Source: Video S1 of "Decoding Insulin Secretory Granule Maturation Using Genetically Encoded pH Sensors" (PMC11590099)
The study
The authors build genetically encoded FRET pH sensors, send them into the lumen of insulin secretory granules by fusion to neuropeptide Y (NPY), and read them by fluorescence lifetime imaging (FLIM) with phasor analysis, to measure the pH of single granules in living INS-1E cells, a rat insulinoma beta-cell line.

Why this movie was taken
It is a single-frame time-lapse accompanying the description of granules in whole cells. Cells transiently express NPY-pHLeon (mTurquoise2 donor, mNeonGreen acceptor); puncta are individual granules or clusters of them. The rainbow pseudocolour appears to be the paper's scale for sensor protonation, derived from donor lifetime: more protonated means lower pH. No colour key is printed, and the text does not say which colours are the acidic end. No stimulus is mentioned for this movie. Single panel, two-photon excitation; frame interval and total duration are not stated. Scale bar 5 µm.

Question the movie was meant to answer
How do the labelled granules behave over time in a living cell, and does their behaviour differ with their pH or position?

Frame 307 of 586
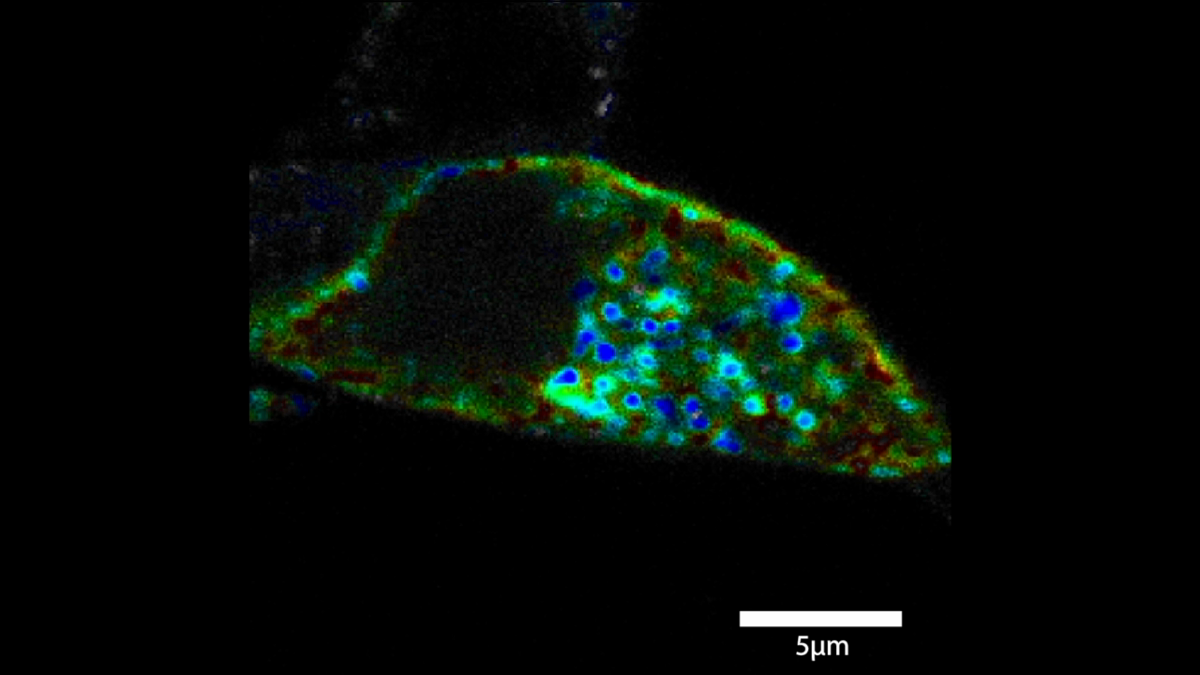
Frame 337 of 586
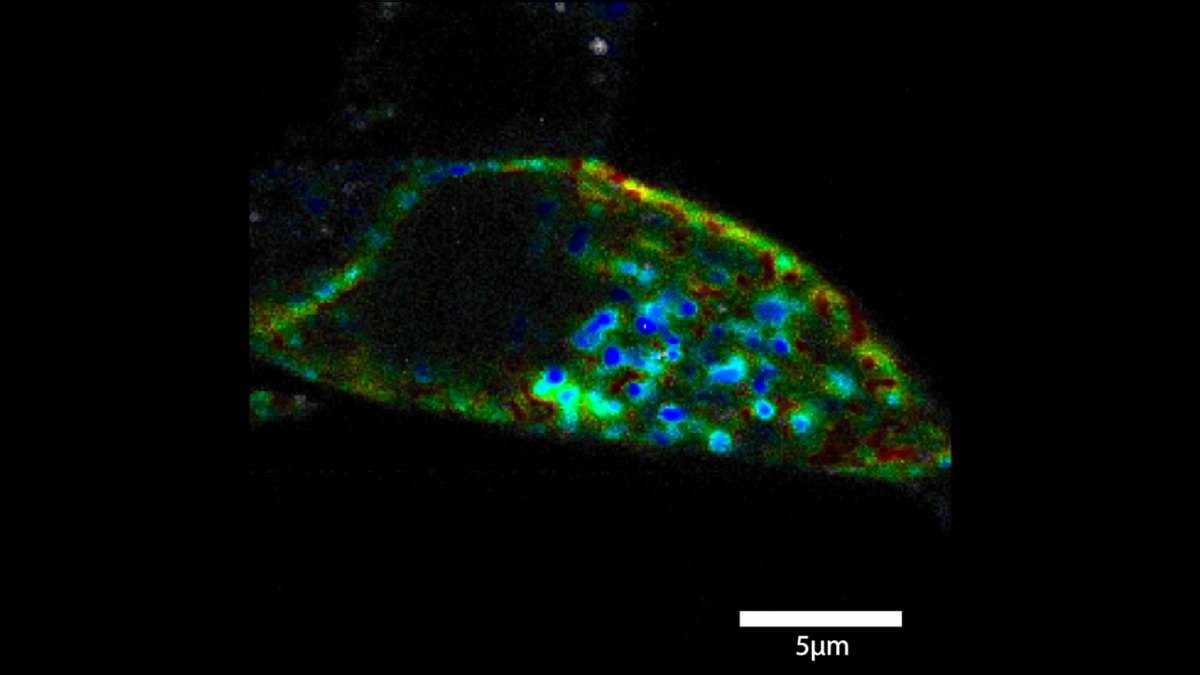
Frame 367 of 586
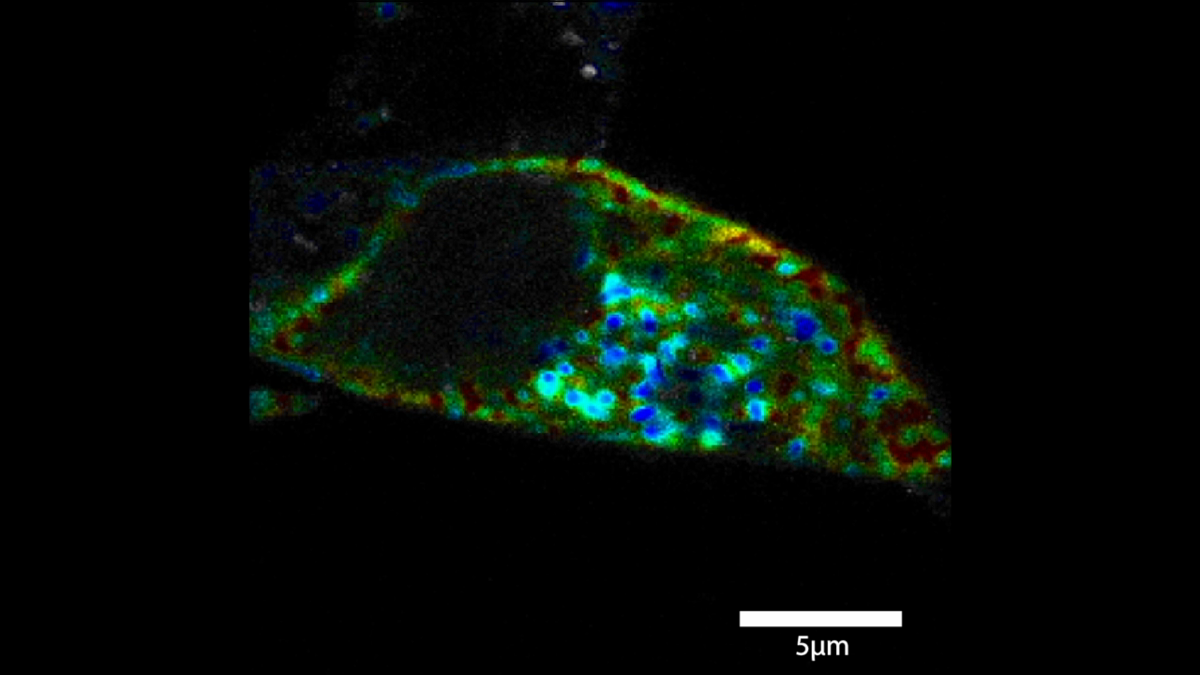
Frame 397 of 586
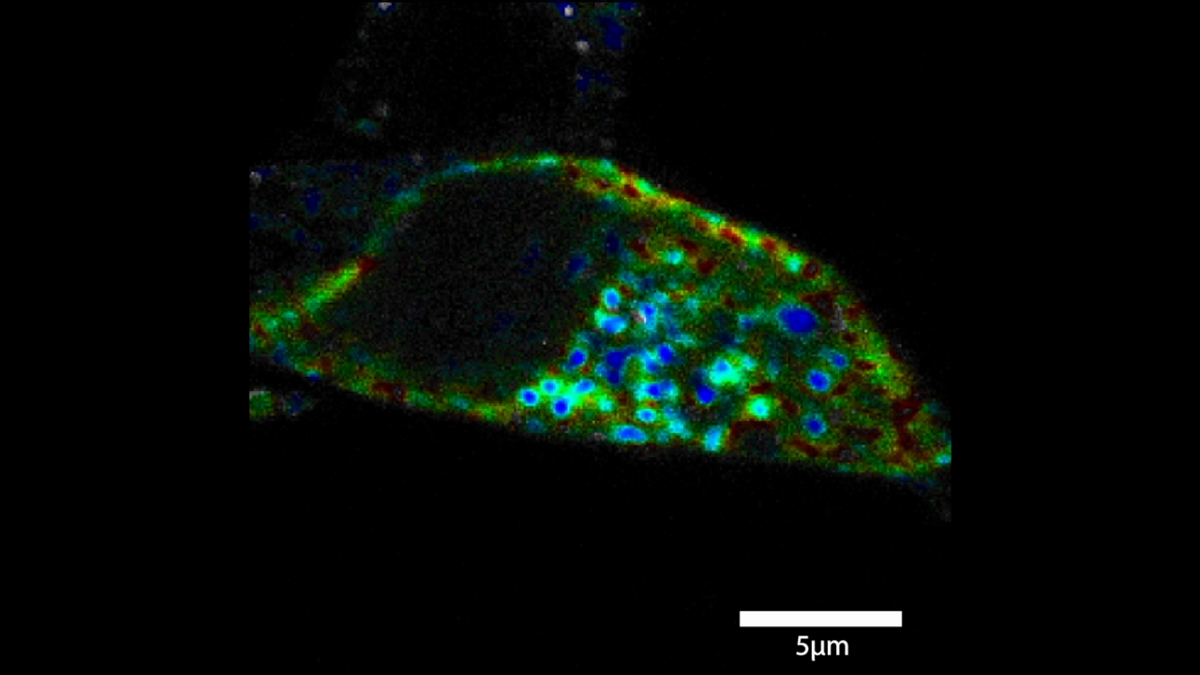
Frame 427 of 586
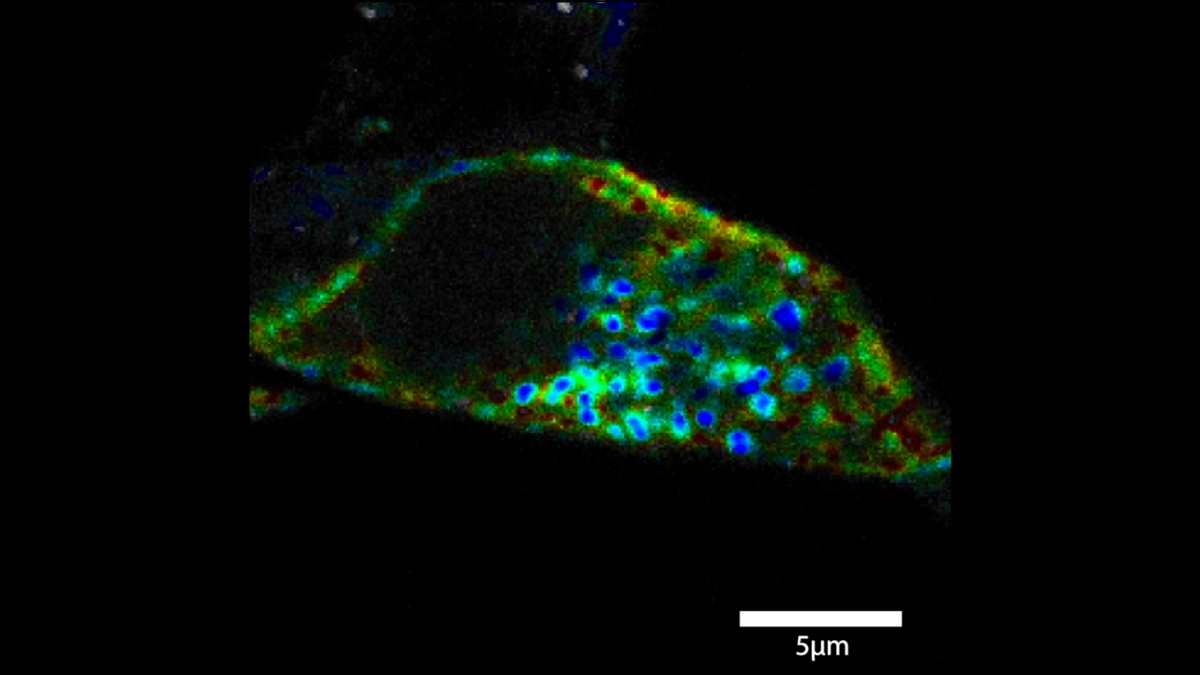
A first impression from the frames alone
A nearly fixed, bright, less-protonated hub persists inside a pool that otherwise remixes. Seen: a bright intermediate-lifetime body recurs at almost the same place in nearly every sampled frame from about 297 to 577. By eye it usually stays within a few tenths of a micron, with some larger excursions around 427-461. A similar but weaker patch is near that place in several earlier frames (for example 83, 116, 129). Its outline changes, and strongly protonated puncta appear at its edge and leave (379, 412, 494, 577). The notes mention it only late and treat the pool as uniformly reshuffling. Inference: this could be a second Golgi/TGN element, a sorting or recycling compartment, a centrosome-linked anchoring site, or one place that keeps trapping granules. A fixed hub would mean the pool has internal architecture, not just crowding.

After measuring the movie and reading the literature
A stationary granule cluster in a beta cell
In one insulin-producing cell in one movie, a bright, slightly less acidic clump stays in almost the same place while most granules around it move, but it is one of at least four nearly fixed spots and was not shown to hold passing granules longer than other places do.

What cannot be settled comes first. No organelle marker, perturbation, raw lifetime data or second cell is available, so what this body is, and why it stays, are untested. Everything below is one body in one cell in one movie.

Insulin granules in a beta cell move constantly, so a structure that does not move is worth checking. The first reader saw a bright, intermediate-coloured body that stays put in the tipward half of the pool from frame 297 to 577. It is there. The 586 file frames contain 155 distinct images. In the 75 covering that interval it is bright and intermediate in colour in 88% of images, against a pool median of 8%. It has the smallest positional spread of 28 tracker starts, 0.14 µm against a median of about 0.6 µm, and without drift correction 91% of positions lie within 0.3 µm; the largest excursions fall at 427-445, as described. At high matched brightness it is less protonated than the rest of the pool, though less so than the larger cluster beside the nucleus. Donor-only granules are blue in Fig S4, so blue is the acidic end.

Several measurements limit the claim. It is fixed from about frame 149, not 297, and its identity before then is uncertain. At least three other places are nearly still, and some random discs are more stable than the hub disc. By colour alone, 8-13% of other sites are less protonated. Trapping is not supported: acidic puncta near it last 1.87 images on average, against 2.44 at random sites, and entries and exits (3 and 3) equal the random median. Tracks are short and no positive control was inserted, so that test is weak.

The best reading is a stationary group of moderately acidic granules, about 55%. A linear colour bar would give roughly pH 5.2, an unchecked inference that favours granules over Golgi; mixing of acidic granules with a less acidic structure could mimic it. A Golgi or TGN fragment is a serious rival at 30%.

The source partly covers this. It describes irregular clusters up to 1 µm and reads a less acidic one, a still of another cell in Fig 4D, as caged granules. It cites this movie only for the rapid motion of granules, especially acidic clusters. A review shows interior granules in microtubule cages, and tracking in INS-1E finds 44.8% of granules immobile. What is left as new is a single live, pH-coloured example of a known kind; the sorting-station idea is open and unsupported.

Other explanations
(1) Golgi/TGN fragment: 30%. For: persistence, ragged outline, less protonated shift and fixity shared with the larger left perinuclear cluster; colour mixing could hide a higher pH. Against: bluer than the left cluster, away from the nucleus, exits of acidic puncta no more than the random median (3). Untested: TGN38/GM130.
(2) Endosomal/recycling or centrosome-linked site: 10%. No direct evidence either way; in primary mouse beta cells most microtubules are not connected to centrioles, which weakens a centrosomal hub. Untested: syntaxin-6, pericentrin.
(3) A place that actively traps passing granules: under 5%. Dwell is below the random median. The test is weak: median track 1 image, 90th percentile 6, and no synthetic trapped granule was inserted as a positive control, so trapping is unsupported rather than excluded.
(4) Chance overlap, drift, repeated frames or tracker bias: under 5%. Duplicates removed, result holds without drift correction, and the same tracker wanders from most other starts.

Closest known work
PMC11590099 (opened; source, nearest): less acidic irregular clusters, called caged; a still, with no persistence or motion for them.
PMC9305484 (opened, passages): review; interior granules trapped in microtubule cages at basal glucose, released by glucose. Same idea; no luminal pH, no fixed body followed.
PMC7725475 (opened, passages): soft X-ray tomography of INS-1E; interior vesicle clusters, mainly after glucose; no time.
PMC12457985 (opened, passages): live INS-1E tracking, 44.8% of insulin granules immobile at 2.5 mM glucose; single granules, no pH. Notes sparse NPY-EGFP signal attributed to Golgi in alpha cells, which supports rival 1.
PMC6393586 (opened, passages): cites Hoboth et al. on a nearly immobile granule class; population diffusivity only.
PMC7748794 (opened, passages): FIB-SEM; microtubules mostly not centriole-connected; fixed tissue.
PMC10063606 (opened, passages): synchronized proinsulin, discrete condensed regions in the Golgi; no pH, no fixed peripheral body.
PMC10731264 (opened, one passage): varied granule motion; no hub mentioned there.
PMC5094852, PMC4195697 (abstract openings only): immature-granule fusion; stationary, diffusive and directed granules near the membrane.
Left as new: one pH-coloured, live example of a less acidic interior body that stays put through about 110 successive images (149-577).

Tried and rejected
Repeated frames: removed, 155 distinct images. Drift: result holds with and without correction. Saturation: 0.4% of cell pixels. Bleaching: cell mean 64.0 to 61.6, too small to create the pattern. Tracker bias: same tracker at 28-29 starts. Colour-brightness coupling: matched bins. Uniqueness: rejected, at least three other nearly fixed places and random discs as stable as 0.68. Trapping: not supported, dwell and entry/exit not above random sites; no positive control inserted. Start at 297: rejected, fixed by about 149. Steady growth: rejected, area falls before it rises.

